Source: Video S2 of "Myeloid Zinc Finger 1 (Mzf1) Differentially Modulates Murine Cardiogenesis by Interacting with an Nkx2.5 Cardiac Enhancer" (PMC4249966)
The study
The authors differentiate mouse embryonic stem (ES) cells by the hanging drop method and ask whether forced expression of Mzf1, switched on with doxycycline at different times, affects the formation of cardiac progenitor cells.

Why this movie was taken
It is a control. The cells are the engineered tetO Mzf1-Nkx2.5 CE eGFP ES line, grown without doxycycline, so the added Mzf1 is not induced. They are filmed as embryoid bodies on day eight of differentiation, for comparison with the parent Nkx2.5 CE eGFP line. Green is eGFP driven by a cardiac enhancer of Nkx2.5 and marks cells in which that enhancer is active, which the authors call cardiac progenitor cells; unlabelled cells are dark. Single panel, magnification 100×. The movie is assembled from 50-70 single pictures taken in series and is not real-time, so the rate of any motion cannot be read from it. No frame interval or scale bar is given.

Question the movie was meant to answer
How do the eGFP-positive cells of the uninduced engineered line look and behave, and does this differ from the parent line?

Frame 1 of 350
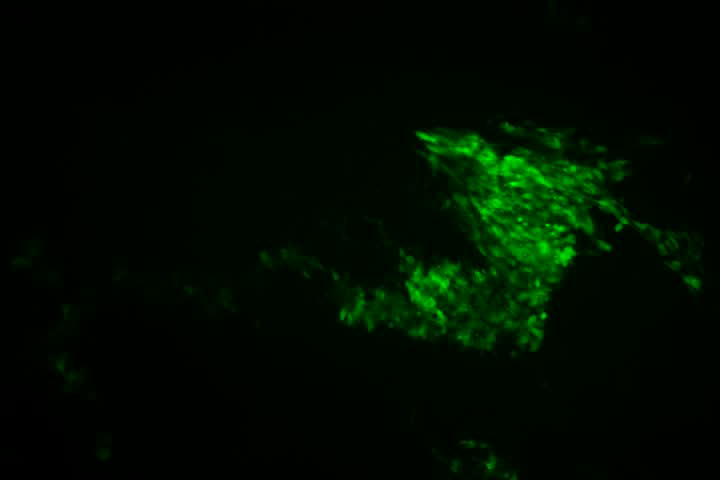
By day eight, this uninduced embryoid body has formed a cardiac territory: one large, coherent patch of cells has the Nkx2.5 cardiac enhancer active, with strands and smaller, dimmer groups of eGFP-positive cells beyond it. In hanging drops, ES cells aggregate and differentiate into mixed lineages. Some form mesoderm and then cardiac progenitors, in which factors such as GATA4 and Smads are known to act on Nkx2.5 enhancers. The dark surroundings may hold enhancer-inactive cells, but fluorescence alone cannot show them.

Within the patch, many cells are elongated and lie roughly parallel in its broad upper arm, while those in the lower arm look rounder and more clumped. The alignment suggests a mechanically connected sheet, perhaps of early cardiomyocytes, since eGFP can persist as progenitors mature. Uneven brightness probably combines differing reporter levels with tissue thickness and focus.

Without doxycycline, the tetO-driven Mzf1 transgene should stay off, so this culture tests whether the engineered line itself, or leaky expression, disturbs cardiac differentiation. The frame shows that enhancer-active cells form without induction; equivalence to the parent line needs that comparison. In other ES cultures, such areas often beat by this stage, so coordinated displacement is what to look for next.

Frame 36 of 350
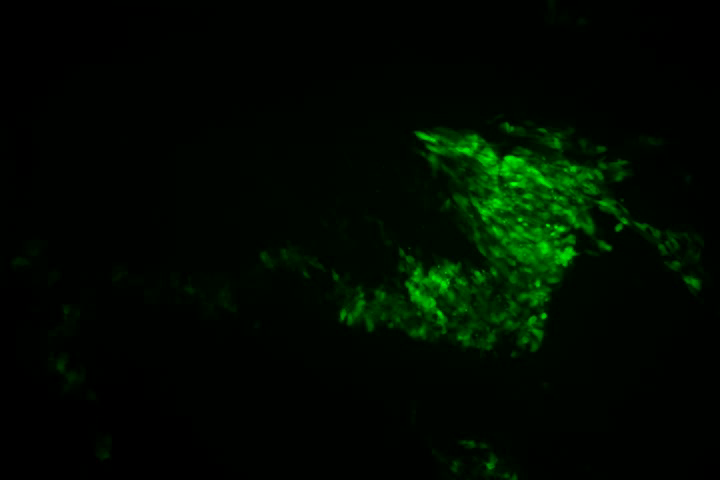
The enhancer-active patch is already contracting. Between successive original pictures its pointed tip and its opposite margin draw toward each other and then spring back, at least twice in this interval, and by frame 36 the patch is long again. The shortening is slight, about half a percent of the distance from tip to margin, so it is easily missed by eye.

Reversible shortening of this kind is best explained by beating, which means that at least some cells in the patch have working sarcomeres. Wild-type mouse embryoid bodies made from hanging drops have been seen to start beating at about day eight [PMC10729424], and this enhancer stays active in early, immature cardiomyocytes as well as in progenitors [PMC5626718]. The patch therefore probably includes young cardiomyocytes.

Only about seven original pictures fall in this stretch, so the beat rate cannot be read. The cells otherwise keep their neighbours, with no migration.

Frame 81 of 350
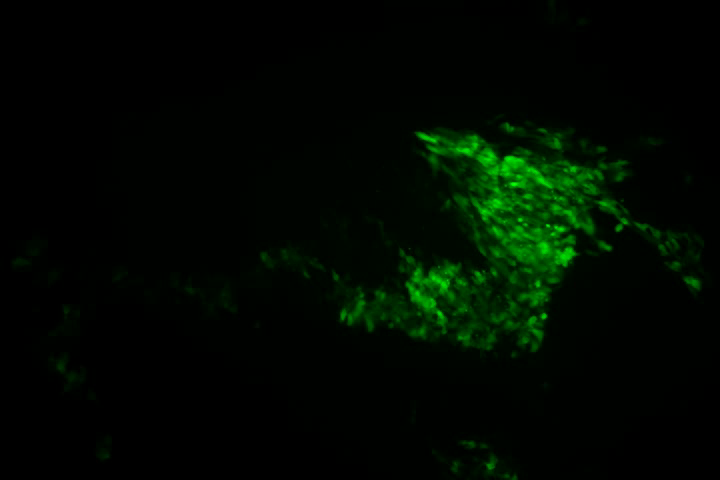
The patch keeps beating: it shortens four more times in this interval and is caught shortened at frame 81. The tip, the sharp margin and the bottom edge all move inward, while the rounder clumps move toward the middle of the lower arm. The tissue thus gathers toward its own interior, as expected if force is generated within or directly beneath the labelled patch.

The far part of the outlying strand and the isolated group below the patch do not take part, which rules out stage shake or a whole-field focus shift as the cause. Those cells may be non-contractile progenitors, or may simply be too weakly attached to the patch to be pulled.

After each shortening the cells return to the same arrangement. Adhesion to neighbours and matrix probably supplies the restoring tension, so the sheet can contract repeatedly without rearranging.

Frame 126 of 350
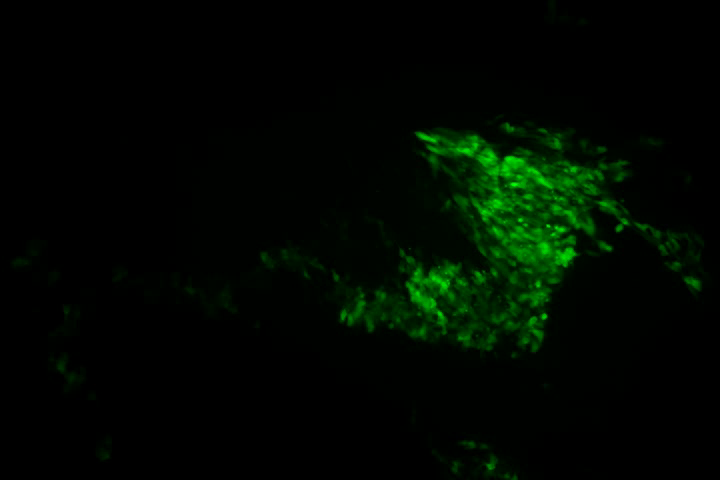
The patch contracts as one unit. Its tip, margins and lower clumps, although far apart, reach their shortened positions in the same pictures, three times in this interval, and no lag between them is resolved. In other cardiac cultures, such synchrony comes from action potentials that spread through gap junctions, and electrical coupling is the probable reason here too. Mechanical pulling by one strong region could contribute, and a wave faster than the picture spacing would look simultaneous.

The eGFP pattern does not follow the beats, as expected of a stable reporter of transcription rather than of calcium or voltage. The dimmest outlying cells are fading gradually, but the empty background has darkened by a similar amount, so this is mainly loss of background light and not evidence that the enhancer is shutting off.

Beating does not show that every labelled cell is a cardiomyocyte, since progenitors in the same sheet would be carried along.

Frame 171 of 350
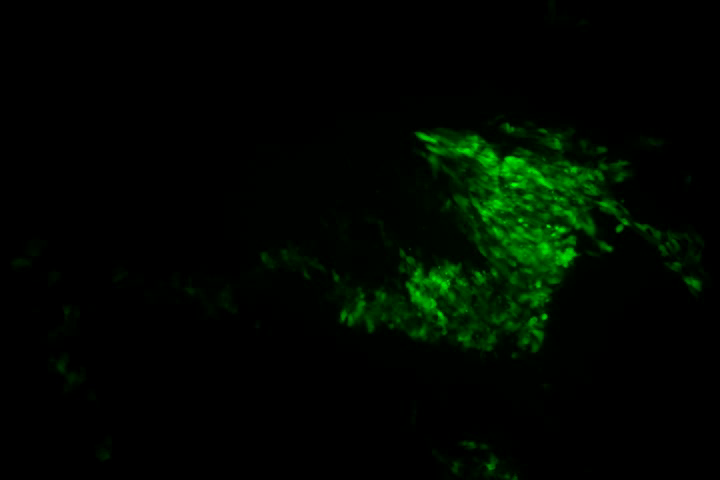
Contraction continues through the movie's midpoint, with four more shortenings, and the patch is relaxed at frame 171. The pointed tip of the upper arm makes the largest movement, and it moves inward roughly along the direction in which its elongated cells lie. Alignment and shortening therefore go together there, as they would if the cells' myofibrils run along their long axes, although the movie does not show myofibrils. The free end may also move most simply because little tissue anchors it.

The lower arm narrows in the same pictures: its rounder clumps and its bottom edge move toward each other. Visible alignment is thus not required for cells to move with the beat.

No eGFP-positive cell clearly appears, divides, detaches or is lost, so the beating tissue looks stable in composition over the sampled time. Slow recruitment or proliferation could go unseen if that time was short.

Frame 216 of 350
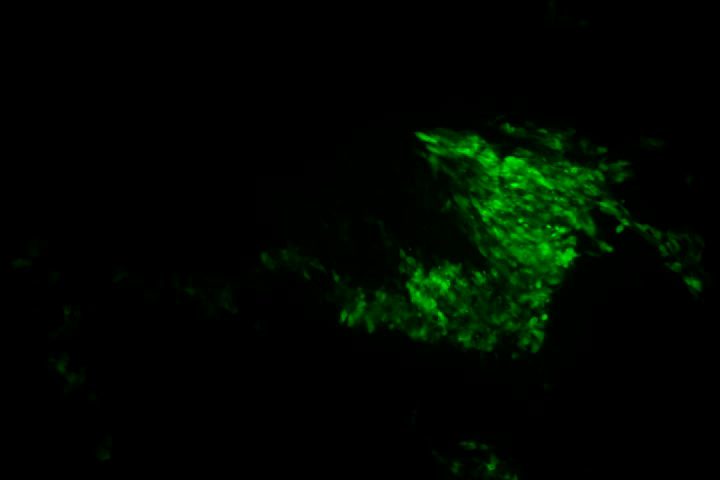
The patch shortens four more times here and is relaxed at frame 216, but not every excursion is equal: after two successive relaxed pictures (frames 191-200) it shortens only partly before a fuller contraction follows. This could be irregular pacing by immature pacemaker-like cells, or pictures that caught some beats before or after their peak.

The contraction is also local. Where the outlying strand joins the patch, its cells are tugged very slightly in time with the beat, while farther out the strand stays still. The pull thus dies away over a short distance, probably because matrix adhesion resists it, and there is no sign that strongly beating tissue beyond the strand is pulling back.

Unlabelled contractile cells beneath the patch cannot be excluded as a source of force, and eGFP reports neither calcium nor voltage.

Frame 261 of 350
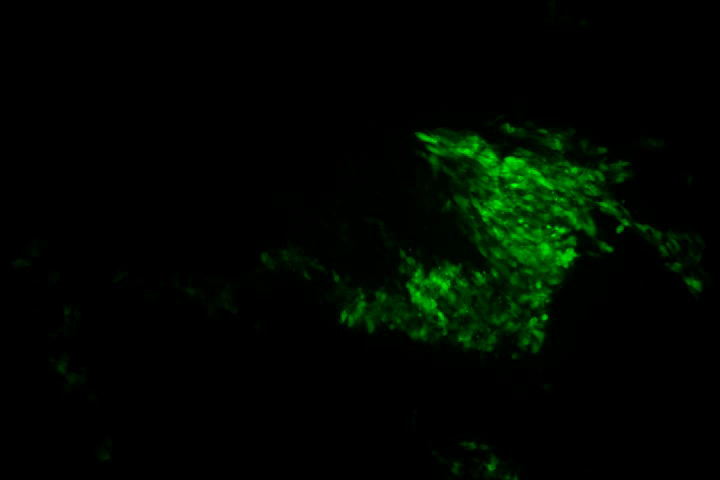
The patch makes its largest excursions so far, and more of them, with five shortenings that the pictures catch, the deepest near frame 241. Frame 261 itself catches the tissue partway between its long and short states. Tip and margin still converge and part along the same lines, so the same mechanically linked tissue is doing the work each time.

The greater depth need not mean that the cells have become stronger. If the exposure falls nearer the peak of the beat, the same contraction will look larger, and if it spans contraction and relaxation it will look smaller. Picture order therefore shows that contraction recurs, but not its rate, its true amplitude or any change in strength.

The cells return to the same neighbours after each cycle. Calcium imaging at a known frame rate would show whether each beat is a full, propagated event.

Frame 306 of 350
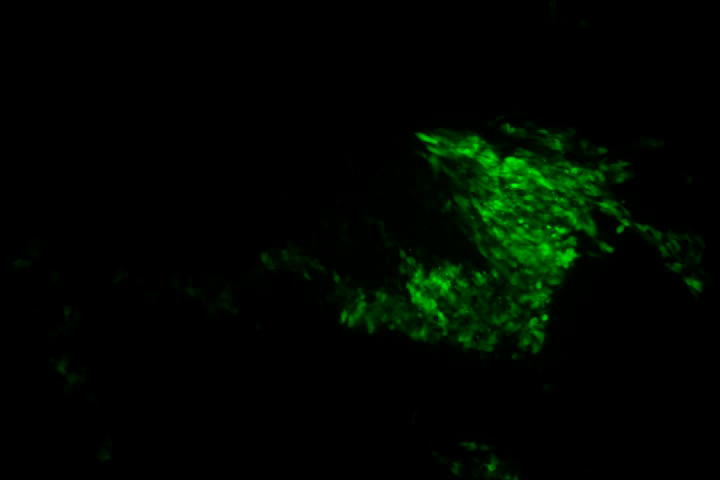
Beating appears to falter and then resume. From about frame 266 to 285 four successive pictures show the patch near its relaxed length with only small movements. It then shortens three times, less deeply than in the previous interval, and is shortened again at frame 306.

Spontaneously beating embryoid bodies often fire irregularly or in bursts, so this could be a brief pause in pacing. Equally, picture taking may have drifted out of step with the beat, so that four exposures in a row missed the peak. The two cannot be separated without the true interval.

Recovery to the same pattern of inward movement suggests that the tissue was not damaged. Since coordinated shortening involves the aligned upper arm, the reading of its elongated cells as early cardiomyocytes gains support, although matrix guidance could align progenitors among them too.

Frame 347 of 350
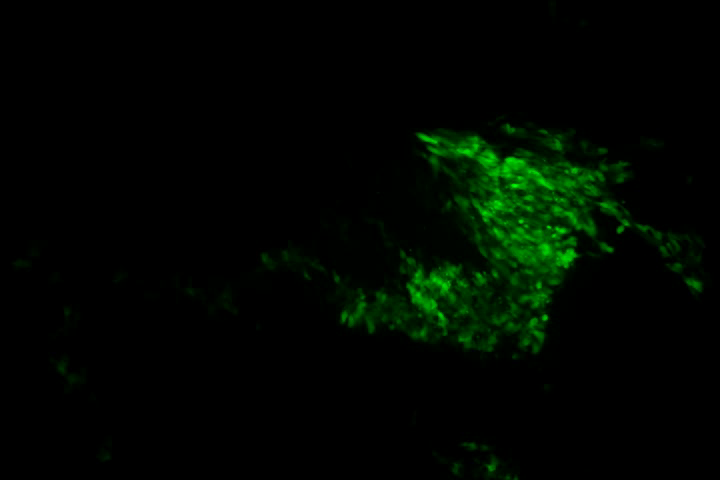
The patch is still beating as the movie ends: it shortens four more times in the same inward pattern and is in a shortened state at frame 347. Its cells keep their neighbours, so what changes from picture to picture is contraction, while the arrangement of the sheet persists. The dim outlying cells remain in place but look fainter than at the start, together with the background, which does not show that their enhancer has switched off.

For the control, this means that the engineered line without doxycycline can carry differentiation as far as a contracting tissue that contains eGFP-positive cells. Any leaky Mzf1 or effect of transgene insertion did not prevent that here. The parent line's movie also shows eGFP-positive tissue making coordinated, reversible movements, so contractile behaviour is shared in kind. The two patterns differ in timing from picture to picture, but rates cannot be compared, and one embryoid body each cannot show whether such areas are rarer, later or weaker in either line.

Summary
In this uninduced embryoid body, some differentiating ES cells have switched on the Nkx2.5 cardiac enhancer and form one large patch, with a thin strand and dimmer groups beyond it. They are present from frame 1, so the movie does not show how they arose. Cells in the upper arm are elongated and roughly parallel, while those in the lower arm are rounder and clumped.

The patch beats throughout. About 29 times in the 70 original pictures, each held for five frames, it goes from a long to a shortened state: the tip, margins and bottom edge move inward together and then return, changing the tip-to-margin distance by about half a percent. The far strand and the separate group below the patch stay still, so this is not camera motion. Shortening is nearly absent from about frame 266 to 285 and then resumes, which could be a pause or unlucky sampling. Between beats the cells return to the same neighbours, with no clear migration, division or loss, and a slow drift is shared by the whole field. The bright patch dims by about 9% and dim cells fade more, much of it from falling background, so reporter loss is not shown.

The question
The movie answers the question in part. Without doxycycline, the engineered line's eGFP-positive cells form a cohesive, regionally organised patch that contracts as one unit (frames 36, 81, 171, 261 and 347). The patch probably includes early cardiomyocytes, in which this enhancer can still be active [PMC5626718], though progenitors may be carried along. Any leaky Mzf1 or insertion effect did not prevent contraction here. The parent line's movie also shows coordinated, reversible movement of eGFP-positive tissue, there arranged in cords and rings instead of a broad sheet, so the behaviour is similar in kind. Beat rate, strength and frequency of beating areas cannot be compared, because the sampling is unknown and each line is represented by one embryoid body. Matched real-time movies and counts are needed.

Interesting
1. The aligned tip of the upper arm moves most, roughly along its cells' long axes, but the unaligned lower arm contracts at the same time. Alignment may therefore shape the direction of shortening without being needed for it, or the free tip may simply be least anchored. I am confident of the movement, not its cause. Staining for sarcomeric α-actinin and F-actin, with traction measurements, would separate these.

2. Contraction fades out along the strand, and the separate group below the patch does not follow it. These cells could be progenitors without sarcomeres, electrically uncoupled, or firmly anchored. I am unsure which. Calcium imaging with connexin 43 and troponin T staining would tell.

3. eGFP level varies strongly between neighbouring cells that move together. This may mean that progenitors and young cardiomyocytes are mixed within one mechanically linked tissue, though thickness and focus contribute. My confidence is moderate. Confocal imaging with troponin T staining, or a destabilised reporter, would test it.

